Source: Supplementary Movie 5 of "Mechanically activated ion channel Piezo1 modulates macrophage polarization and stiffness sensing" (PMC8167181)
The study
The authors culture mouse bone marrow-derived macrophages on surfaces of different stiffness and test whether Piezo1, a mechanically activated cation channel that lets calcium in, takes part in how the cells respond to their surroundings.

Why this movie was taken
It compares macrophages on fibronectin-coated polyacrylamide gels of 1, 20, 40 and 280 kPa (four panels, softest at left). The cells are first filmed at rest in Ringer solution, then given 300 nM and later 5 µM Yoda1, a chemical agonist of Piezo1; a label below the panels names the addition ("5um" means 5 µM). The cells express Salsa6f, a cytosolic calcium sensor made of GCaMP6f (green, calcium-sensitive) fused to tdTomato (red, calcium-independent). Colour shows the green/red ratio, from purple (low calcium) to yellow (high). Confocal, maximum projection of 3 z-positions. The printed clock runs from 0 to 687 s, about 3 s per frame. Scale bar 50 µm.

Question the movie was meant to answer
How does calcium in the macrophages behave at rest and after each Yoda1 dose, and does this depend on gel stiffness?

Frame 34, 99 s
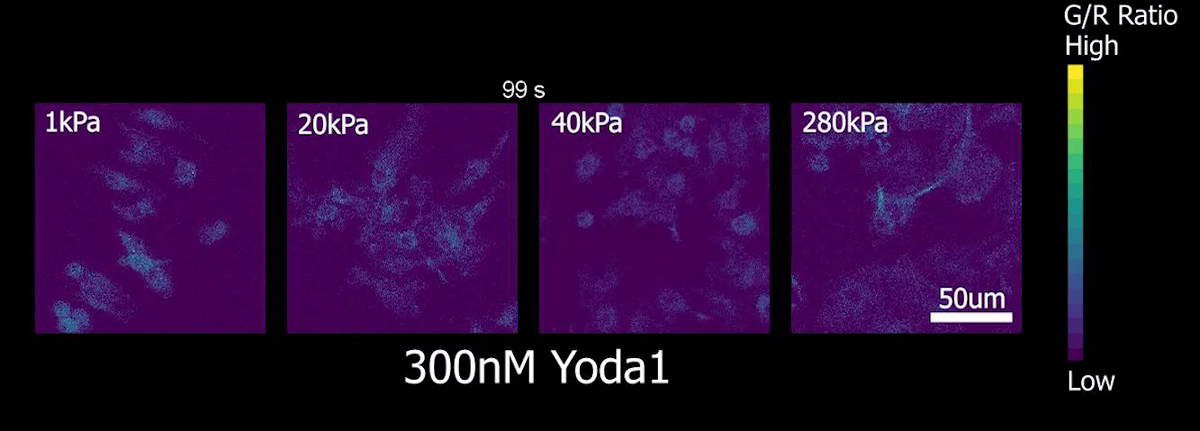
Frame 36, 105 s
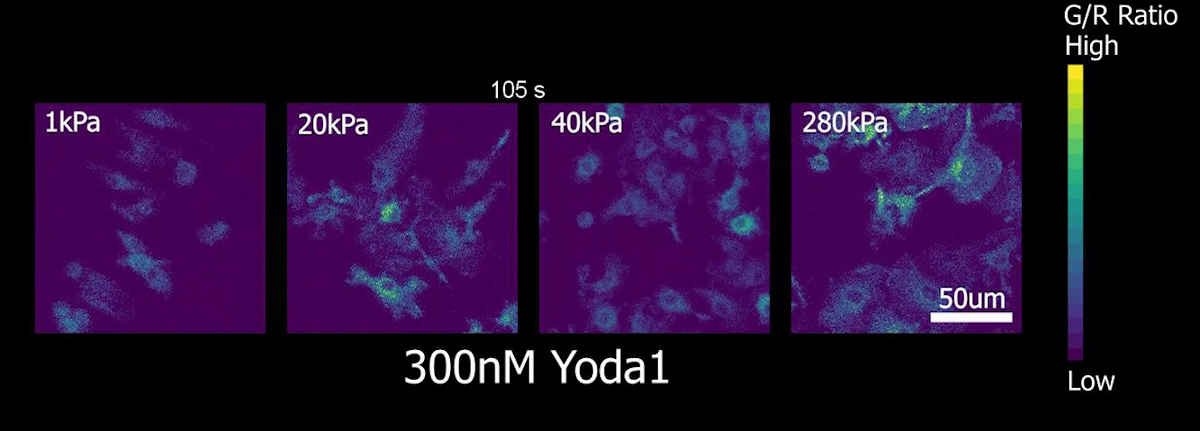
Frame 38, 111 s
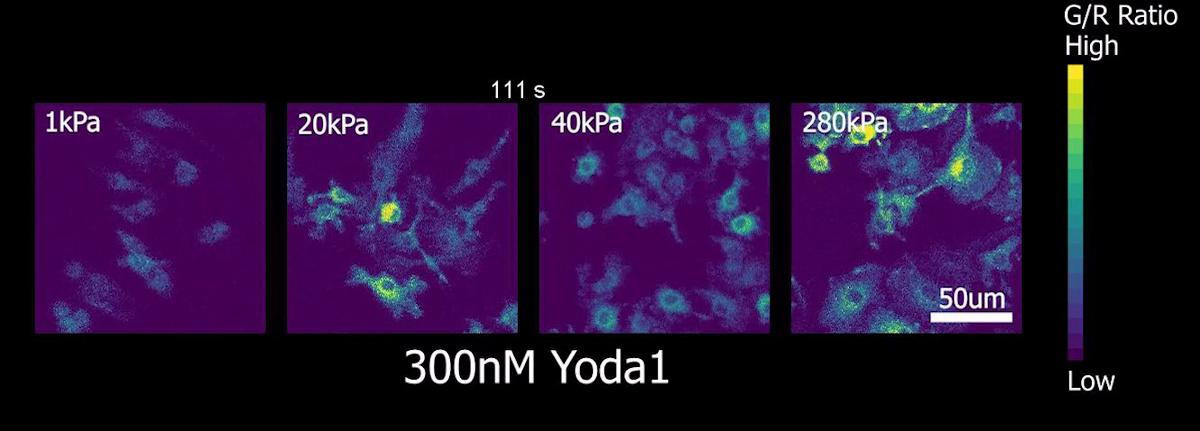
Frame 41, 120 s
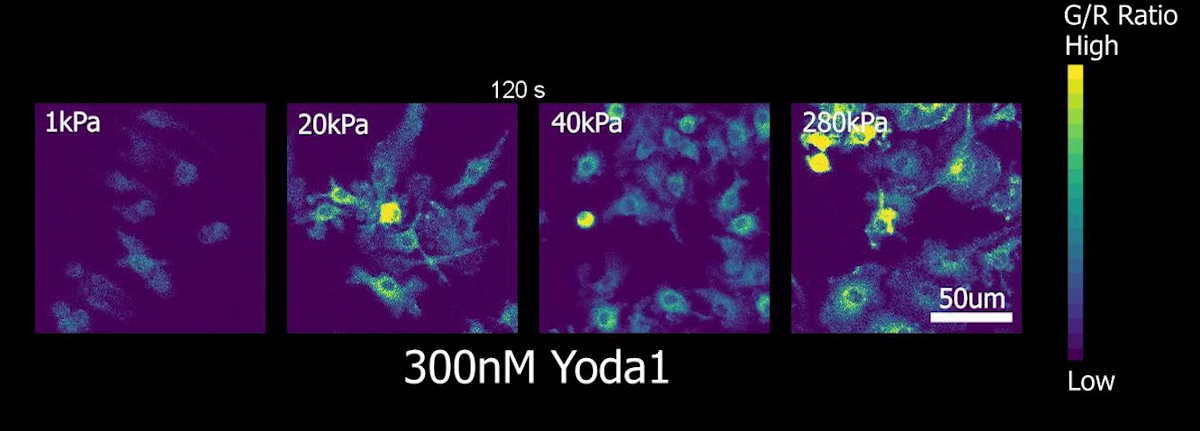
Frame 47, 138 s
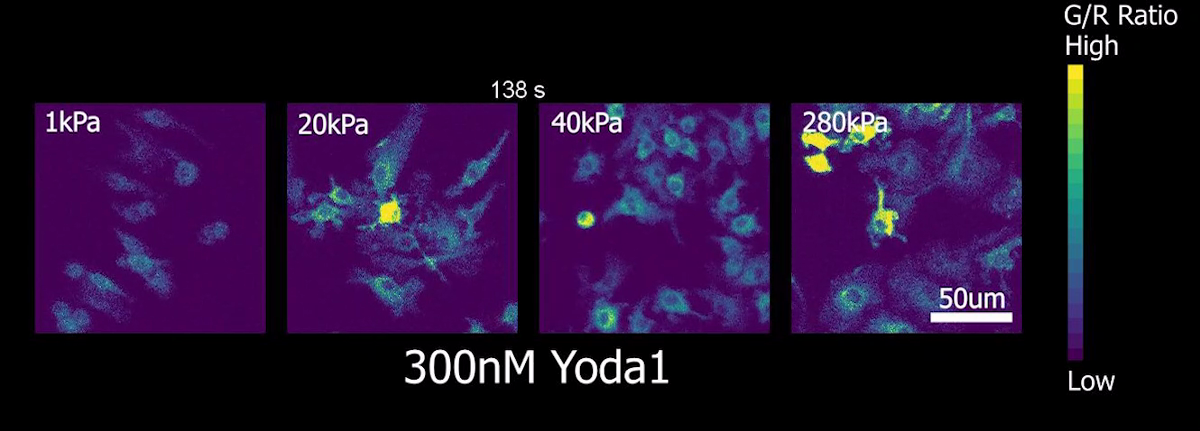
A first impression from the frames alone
One short process acts as a recurrent calcium hot spot, partly independent of its cell body. Seen: the same short process lights early (about 99 s), brightens without its body at about 321 s, revives near 459 to 462 s while the body only holds, brightens as the body falls at about 492 to 498 s, looks bright again over a low body at 549 s, and rises weakly at 684 to 687 s. Repetition at one site over nearly 600 s, at both doses, is more striking than any single event. Inference: a stable local domain, such as clustered Piezo1, a tense adhesion or local ER, confined by buffers and pumps. Flattening of the body or thickening of the process could alter the displayed signal.

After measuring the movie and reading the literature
Macrophage arm repeats calcium pulses without its body
After a Piezo1-activating drug, one short arm of one macrophage on a stiff gel brightened four clear times while its cell body stayed level or fell, but the paper already describes calcium events restricted to such arms under other conditions.

The cause of these pulses cannot be tested here: there is no calcium-free, blocker, channel-tagged or traction recording, and only compressed, probably time-smoothed colour. What follows is what is seen, in one arm of one cell.

A drug that opens Piezo1 reaches the whole cell, so one expects the whole cell to fill with calcium, and mostly it does: arm and body correlate at 0.90 over the record. But the arm, silent for 93 s of rest, also brightens alone. At 324 s, late in the low dose, it climbs from 0.09 to 0.71 and falls back within about 15 s while the body stays at 0.20, and the signal stops at the narrow neck. It rises at 498 s while the body falls, and at 549 and 594 s over a flat body. That is 4 clear events of 10 times tested. Two more are weak. A blind search flagged only 324, 462 and 498 s at this site, so the later events rest on the traces. Width and position barely change through the two large events.

Four events are not independent. At 99 s a neighbour's bridge lights first, at 462 s the body is near display ceiling and all arms rise, at 480 s the body rises, and 639 s is mostly the neighbour's lobe. That lobe also rises around 498 s, peaking just after the arm.

Is this a special site? The evidence conflicts. At 324 s the tip of the opposite arm, about 30 µm away, lights in the same frame, and the brightest point within the arm moves, which suggests thin arms in general. Yet in 3 of 4 clear events only this arm lights, which suits a preferred site. In Movie 1, ends of about five Piezo1-knockdown cells light after Yoda1, by eye, with no local events detected before the drug. That may be residual Piezo1 or another source.

The authors know such events. Their Methods say calcium events were often restricted to processes at baseline and after soluble signals, and Supplementary Fig. 8 shows one. For Yoda1 they describe global rises, and Fig. 3g plots whole-cell peaks only. Peripheral Piezo1 flickers and microglial process transients are established elsewhere.

What is left as new is small: repeated arm-only pulses in one cell under an agonist treated as global. Local entry into a poorly mixing arm is the likeliest account, at less than even odds; a fixed domain, store release and spontaneous activity all remain open.

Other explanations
1. A stable specialised domain in this arm (clustered Piezo1, tense adhesion): favoured by 3 of 4 clear events lighting only this arm; against it, the brightest point moves (mid-process at 324 s, distal at 498 s) and the opposite arm lights at 324 s. Untested. About 0.2.
2. Local store release or store-operated entry after Yoda1: fits 15 s events and persistence under siPiezo1; untested. About 0.12.
3. Ordinary spontaneous process events, unrelated to Yoda1: the paper reports these at baseline; 93 s of rest on one arm cannot exclude them. About 0.15.
4. Neighbour's overlapping lobe: explains 639 s and part of 99 s, may add to 498 s (lobe +0.15), not 324, 549 or 594 s (lobe +0.04, -0.08, +0.03). About 0.04 as a full account.
5. Thickness, focus or motion acting on the display: width and centre nearly constant at 324 and 498 s, no field-wide jump; possible for 684 s. About 0.04.

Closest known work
Nearest: PMC8167181 (source, opened): same cells and sensor, process-restricted events at baseline and with soluble signals. Left as new: only that one arm repeats such events during Yoda1, which the authors treat as global.
PMC6685976 (opened, passages): Piezo1-dependent local flickers, more often at the cell periphery and at traction hotspots; TIRF, without external force, not macrophages.
PMC10791787 (opened, passages): microglial transients about 5 times more frequent in single processes than somata; not Yoda1.
PMC4424843 (opened, passages): a microglial transient mainly in processes, in vivo.
PMC10741634 (opened, passages): Yoda1 increases Piezo1 clustering at the front and Ca2+ polarisation in myoblasts; not repeated pulses.

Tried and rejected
Standard viridis inversion (large residual), replaced by luminance against the movie's bar. First event search used a crop that took in the dose label and gave false events at 90 s, redone. Movie 2 search found mostly clock digits, not used. Thickening, sideways motion, repeated frames and a field-wide jump at 324 s: looked for, not found. A minor rise at about 297 s (process 0.24, body 0.16) was not counted. My earlier view that thin arms in general respond together is weakened: 1 of 4 clear events.

